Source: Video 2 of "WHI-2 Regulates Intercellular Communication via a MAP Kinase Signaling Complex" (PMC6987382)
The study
Germinated asexual spores (germlings) of N. crassa can grow towards one another through short protrusions called conidial anastomosis tubes and fuse. The authors study what the proteins WHI-2, CSP-6 and AMPH-1 do in this process, and also examine endocytosis and mitochondrial organisation.

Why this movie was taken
It is a wild-type time-lapse of mitochondria in germlings that are interacting with each other; no mutant is shown. The cells carry GFP-tagged ARG-4, a mitochondrial enzyme, so the signal reports mitochondria. Left panel: transmitted-light view of the cells. Right panel: ARG-4-GFP fluorescence of the same field, shown in greyscale (bright = mitochondria). The paper's localization imaging used a spinning disk confocal microscope with a 100x objective. The printed clock runs from 00:00 to 26:30, most likely minutes:seconds, though the unit is not stated. Scale bar 2 µm.

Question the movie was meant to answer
How are mitochondria arranged in two interacting germlings, including near the place where the cells meet, and does this arrangement change over time?

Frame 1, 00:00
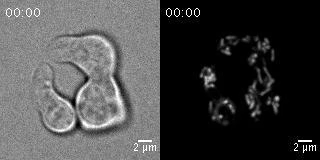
Two wild-type *Neurospora* germlings are homing on each other. Each consists of a rounded spore body and a protrusion. The larger cell's broad outgrowth leaves through a narrow neck and bends back, so that its tip points at the short protrusion of the smaller cell. The spore bodies also touch, but the facing tips are the likely site of fusion. Their outlines are too faint there to tell whether they have already made contact.

From other work, interacting tips take turns sending and receiving signals through MAK-2 and SO, while actin and secretory vesicles drive growth. After contact the walls are dissolved, the membranes merge and the cytoplasm mixes. Mitochondria, carried largely along microtubules in this fungus, could supply ATP and buffer calcium near the tip.

ARG-4-GFP shows each cell's mitochondria as short rods and grains, with longer tubules near the larger cell's neck. In the smaller spore they curve around an unlabelled space, probably a vacuole or nucleus. Both protrusions contain mitochondria: a dense cluster lies close to the smaller cell's tip, while those of the larger cell appear to stop short of its apex. Some apparent fragments may be tubules leaving the focal plane. The movie tests whether this arrangement changes as the cells interact.

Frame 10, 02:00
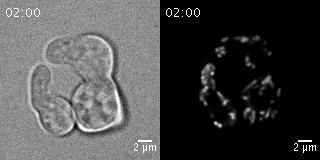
The smaller germling keeps its protrusion packed with mitochondria while the organelles behind it rearrange within tens of seconds. Its protrusion was at first separated from the spore by a nearly mitochondria-free stretch. By 01:00 a long tubule spans that gap, and by 02:00 shorter pieces trail from tip to spore. Motor-driven movement along microtubules could do this, but tubules drifting through the focal plane, or fission and fusion, could look similar. The tip cluster persists throughout, so something probably retains mitochondria there.

The larger cell's mitochondria also reshuffle: the long neck tubules give way to short rods and a transient loop. Only a small group sits near its tip, leaving the apex clear, perhaps for secretory vesicles.

A focus shift at 02:00 sharpens both tips. They lie very close, with separate rounded outlines, the smaller one facing the underside of the larger cell's tip. No mitochondria are seen crossing, so nothing yet indicates cytoplasmic fusion. Neither protrusion has clearly lengthened.

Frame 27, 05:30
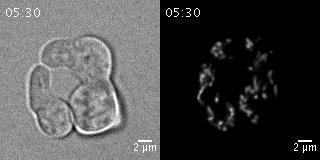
The two germlings bring their tips into contact by about 03:30, and the contact face then widens. The two bright rims between them merge into a single edge no thicker than one cell's own rim, consistent with wall-to-wall contact, though optical blur could hide a thin gap. The face is about 1.3 µm long at first and 1.6 µm by 05:00, so the tips flatten against each other. Once the slow drift of the whole pair is removed, the larger tip creeps outward by only about 0.35 µm over the interval.

The larger cell also enriches mitochondria behind its tip. The sparse group of 02:00 becomes a compact cluster by 03:00 and persists, staying roughly 1–1.5 µm behind the apex as it advances. Both partners now carry a tip-proximal cluster, probably from delivery plus local retention, perhaps supporting ATP supply for secretion and wall remodelling.

Elsewhere the network stays fluid. Long tubules reappear along the larger cell's neck around 03:00–04:00, so their earlier loss was transient. In the smaller cell, tubules link cluster and spore at 03:00 and 03:30, then look shorter; microtubule transport, fission or focus could explain this. The clusters remain separate, with no mitochondria in the strip between them, so nothing indicates cytoplasmic fusion.

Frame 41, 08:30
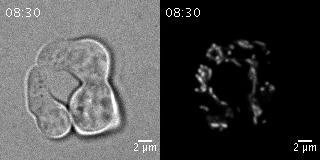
The two germlings keep their tips pressed together and enlarge the contact, whose face lengthens to about 1.9 µm by 07:30. The larger tip gains only about 0.3 µm outward by then, because part of its apparent shift is a slow drift carrying both cells, spore bodies included. The smaller protrusion hardly moves once that drift is removed. By 08:00 the bright edge between the tips has faded. Wall remodelling could do this, but focus changed at the same time and a weak line remains, so it does not show that the wall has opened.

Each cell keeps its own tip cluster, and the gap of about 1 µm between them persists with no mitochondria visibly crossing. The clusters' internal order is fluid: the larger cell's becomes a ring at 06:30, loses it, and re-forms one by 08:30, perhaps around a vacuole or nucleus.

Behind the clusters, supply routes appear and vanish. In the larger cell, tubules line up from cluster toward neck at 08:00 but are mostly gone 30 s later, while a long strand links outgrowth and spore. The smaller cell's outer tubule lasts to 08:00, then an inner chain remains. Microtubule transport, fission or focal drift could explain this.

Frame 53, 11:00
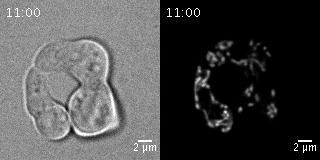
The two germlings now reorganise their mitochondria in opposite ways. In the smaller cell, the compact tip cluster loosens into tubules running back toward the spore. An outer branch appears by 09:30 and lengthens, parallel strands flank the protrusion at 10:30, and by 11:00 two tracks almost connect with a network in the spore. This stepwise build-up over about 90 s suggests tubules being drawn out along microtubules, possibly with fusion, though spore mitochondria entering focus may add to it.

The larger cell's long neck strand lasts until about 10:00, then gives way to a gap at the neck with grains and short rods in the spore. Fission, transport or movement out of focus could explain this. Its tip ring opens into a cup, then becomes a granular cluster, so the ring was transient while tip enrichment persists.

The tips show no clear further advance. A boundary still separates them, and the clusters stay apart with no visible mitochondrial crossing, so cytoplasmic fusion remains unsupported.

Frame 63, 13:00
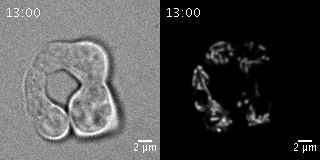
The smaller germling rebuilds the link between its tip mitochondria and its spore, this time along the inner side of the protrusion. That track is reduced to a short rod at 11:30. A long tubule then runs back from the tip cluster by 12:00, meets the spore network by 12:30 and still spans the protrusion at 13:00, while the outer track breaks into a short curved piece. Extension along microtubules plus fusion with spore mitochondria probably explains this, though a tubule tilting into focus could contribute. The tip cluster draws out into strands converging toward the partner.

The larger cell briefly almost joins its tip cluster to the tubule behind it at 11:30, then loses that link by 12:00. Its cluster stays put and is a rounded, cage-like mesh by 13:00. Its spore mitochondria gather at the end away from the neck.

By 13:00 the boundary between the tips is no longer distinct, but focus has changed, so wall opening cannot be inferred. A narrow mitochondria-free gap still separates the clusters, with no visible crossing.

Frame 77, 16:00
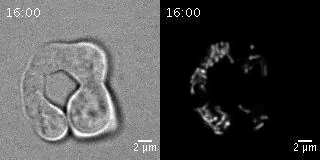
The larger germling now brings mitochondria forward into the apical zone it had kept clear. Its cluster stretches toward the partner, and at 15:30–16:00 a chain of grains bridges most of the strip, about 1 µm wide, that had separated the two clusters. Secretion may have slowed after contact, freeing the apex for organelles. A faint boundary, now about 2.5 µm long, can still be traced from the notch in the outer contour to the enclosed space between the cells, so the wall has probably not opened widely. No mitochondrion is seen crossing, so fusion remains unsupported.

The smaller cell keeps its tubular link from tip to spore until 15:00, with paired strands flanking the protrusion at 14:00. By 15:30 the link is gone, leaving a mitochondria-poor gap behind a compact cap at the tip. Fission or withdrawal along microtubules could do this, as could tubules leaving focus. The cap's persistence favours local retention.

Behind the larger cell's cluster, a near-continuous chain at 14:00 breaks into short rods. Its spore network vanishes within 30 s, by 13:30, leaving a few rods, which is probably partly focal movement rather than true depletion.

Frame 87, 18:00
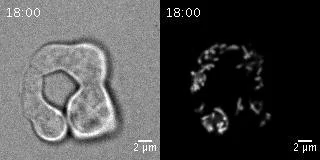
The larger germling disperses its tip cluster: the dense group at 16:00 loosens by 17:00, and by 18:00 rods and grains trail along the outgrowth. From 17:30 others line the neck side, making a broken chain from tip region to neck. Transport along microtubules probably contributes, but so does a focus shift at 18:00.

The larger cell's forward chain withdraws or breaks, and at 17:00 a gap of about 1 µm again separates the clusters, so their near-contact was brief. By 17:30 short rods lie between the clusters, and at 18:00 one appears to adjoin the smaller cell's cluster. A faint wall line can still be traced between the tips through 17:30, so these rods are more likely to lie against the wall than in a wide pore. At 18:00 the changed focus hides the line, both cells carry the same label and no crossing is followed, so fusion remains unproven.

The smaller cell keeps its tip cluster, still supporting retention. Its outer row nearly meets long straight spore tubules at 16:30, then separates. Those tubules become a curved shell by 18:00, perhaps around a vacuole or nucleus.

Mitochondria reappearing in the larger spore at 16:30 argue against lasting depletion.

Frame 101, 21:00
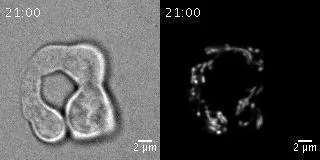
The two germlings now fill their contact zone with mitochondria, the strongest sign so far of a shared cytoplasm. At 18:30 and 19:00 their tip clusters are still distinct. From 20:00 rods and strands occupy the former gap and do so in every image to 21:00, with parallel strands running through it at 20:30 and short rods reaching toward the larger cell at 21:00. The faint wall line traceable until 17:30 can no longer be detected. Wall breakdown, membrane merger and microtubules passing through the opening would produce both changes, so fusion has probably taken place. Focus also changed at 18:00, however, no pore edge is resolved and no mitochondrion is followed across. In *Fusarium*, tubular mitochondria do move between germlings once such tubes have fused (PMC5937734).

The smaller cell's compact tip cap spreads into these strands, so any local retention has probably relaxed. A tubule links its protrusion to its spore at 19:30, then shrinks to scattered grains by 21:00.

In the larger cell, a branched spore network appears by 20:30 and a strand enters the neck by 21:00, while a long tubule spans the bend. Transport and fusion probably contribute, as may focal drift.

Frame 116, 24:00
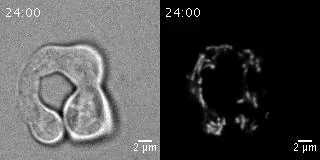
The two germlings now line up their mitochondria along one shared route through the contact zone, which strengthens the case for a joined cytoplasm. Separate rods lie there at 22:00 and parallel tubules at 22:30. From 23:00 a row builds along the inner side of the smaller cell's protrusion, and by 24:00 a nearly continuous track about 7 µm long runs from the larger cell's tip region almost to the smaller spore. Microtubules extending through a pore, with mitochondria moving and fusing along them, could produce this. No wall is visible across the junction, but no pore is resolved and no mitochondrion is followed across, so overlapping tubules from two cells remain possible.

The larger cell loses the long tubule spanning its bend: by 23:30 short rods and a gap replace it, through fission, transport or focus. Its spore mitochondria form a shell at 22:30, probably around a vacuole or nucleus, then shrink to scattered groups. The smaller spore's mitochondria thin at 22:00 but return within 30 s, so focal movement is likely there.

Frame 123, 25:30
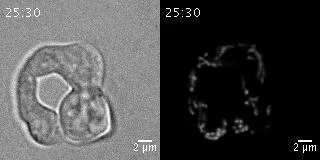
The two germlings keep their shared mitochondrial route for another minute. At 24:30 and 25:00 a nearly continuous row still runs from the contact zone along the inner side of the smaller protrusion almost to its spore, while the upper part becomes a looped mesh and then parallel strands reaching into the larger cell's outgrowth. A route that outlasts this remodelling fits microtubules running through a joined cytoplasm. By 25:30 it is broken into separate groups, but a strong focus shift occurs then, so fragmentation may be only apparent.

That shift restores an outline contrast like that of the first minutes of contact, when a bright wall crossed the junction beneath a sharp outer notch. Now neither is seen: one smooth outer contour covers both cells and their interiors look continuous. This makes fusion the best explanation, although no pore edge or crossing mitochondrion is resolved.

The larger spore briefly fills with rods and a curved peripheral strand at 24:30, then shows fewer by 25:30. Mottled patches inside it, probably vacuoles, also shift, so its contents remain mobile. A long tubule lines its outer bend at 25:30, through transport, fusion or focus.

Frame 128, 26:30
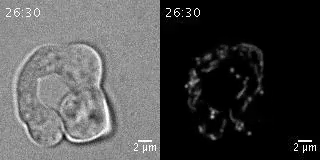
The larger germling now carries mitochondria through its neck along two sides. At 26:00 the network at its bend is clumped and stops short of the neck. By 26:30 parallel tubules follow the outer wall into the neck and nearly meet rods in the spore, while a shorter strand lines the inner side. Microtubule transport with some fusion probably explains this, though focus has shifted strongly.

The smaller spore's mitochondria form a shell at 26:00, probably around a vacuole or nucleus, joined to a winding tubule in the protrusion. By 26:30 the shell is in pieces and the protrusion holds short, dense rods separated from the spore group.

Around the contact site the continuous row is no longer seen: groups lie on either side with a gap of 1–2 µm between them. The organelles may have moved apart or left the focal plane, since the whole signal is dimmer after the focus shift. The outer contour stays smooth where the tips met, with no wall across the junction; a shallow notch at 26:30 lies about 6 µm away, within the larger cell's outgrowth. The movie ends with fusion likely, but without a mitochondrion followed from one cell into the other.

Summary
Two wild-type germlings complete their final approach, join their tips and probably fuse, while their mitochondria rearrange around the contact. In other work, MAK-2 and SO alternate at the facing tips (PMC13075794), and kinesin-1 is believed to move mitochondria in this fungus (PMC5133687). At 00:00 the smaller cell holds a dense cluster near its tip, while the larger keeps its apex clear. The larger cell gathers a similar cluster by 03:00, and the tips abut by about 03:30. Their contact face then lengthens from about 1.3 to 2.5 µm by 16:00. Rods, tubules and rings reorganise within 30–60 s, yet a strip about 1 µm wide between the clusters stays free of mitochondria until about 11:00. It is bridged only briefly before 18:00, as at 15:30–16:30, then occupied in every image from 20:00 to 25:00. The wall line across the junction is traceable until 17:30 and undetectable afterwards. At 24:00–25:00 a nearly continuous row leads from the contact zone almost to the smaller spore. Transport, fission and fusion of mitochondria probably contribute, but so does focal movement.

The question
The movie answers most of it. Both germlings contain rods, grains and short tubules in spores and protrusions, sometimes curved around unlabelled spaces. Mitochondria cluster near both facing tips but are kept out of the strip where the cells meet, and they enter that strip at about the time the wall line disappears. This agrees with the authors' legend, which says ARG-4 is absent from the interaction zone until fusion is attained. The exact moment of fusion is not shown: focus changed at 18:00, no pore edge is resolved, both cells carry the same label and no crossing is followed. Single-plane views also leave individual fission, fusion or depletion events uncertain. In the last minute the strip looks empty again, with the focus strongly shifted. One pair, without a non-interacting control, cannot show that the tip enrichment is caused by interaction.

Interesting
1. Mitochondria stay out of a strip of about 1 µm at the contact for most of the first 15 min, then fill it from 20:00. Secretory machinery or cortical actin may hold an exclusion zone that dissolves at fusion. High confidence in the change, low in the cause. Test: image a vesicle or exocyst marker together with mitochondria, in volume.

2. The wall between the tips and the outer notch are clear at 03:00–07:30 but absent in the comparably focused view at 25:30–26:00. This most likely means the wall was removed and the cytoplasms joined, probably between 17:30 and 20:30. Moderate to high confidence in fusion, moderate in its timing because focus varies. Test: label the partners' mitochondria differently, add cytosolic and membrane markers, or photobleach one cell.

3. The larger cell's tip mitochondria form a transient ring (06:30, 08:30) and later a cage-like mesh (13:00). They may wrap a nucleus or vacuole that travels near the tip. Moderate confidence in the shape, low in the identity of the enclosed object. Test: co-image histone and vacuole markers, and depolymerise microtubules to see whether the rings persist.

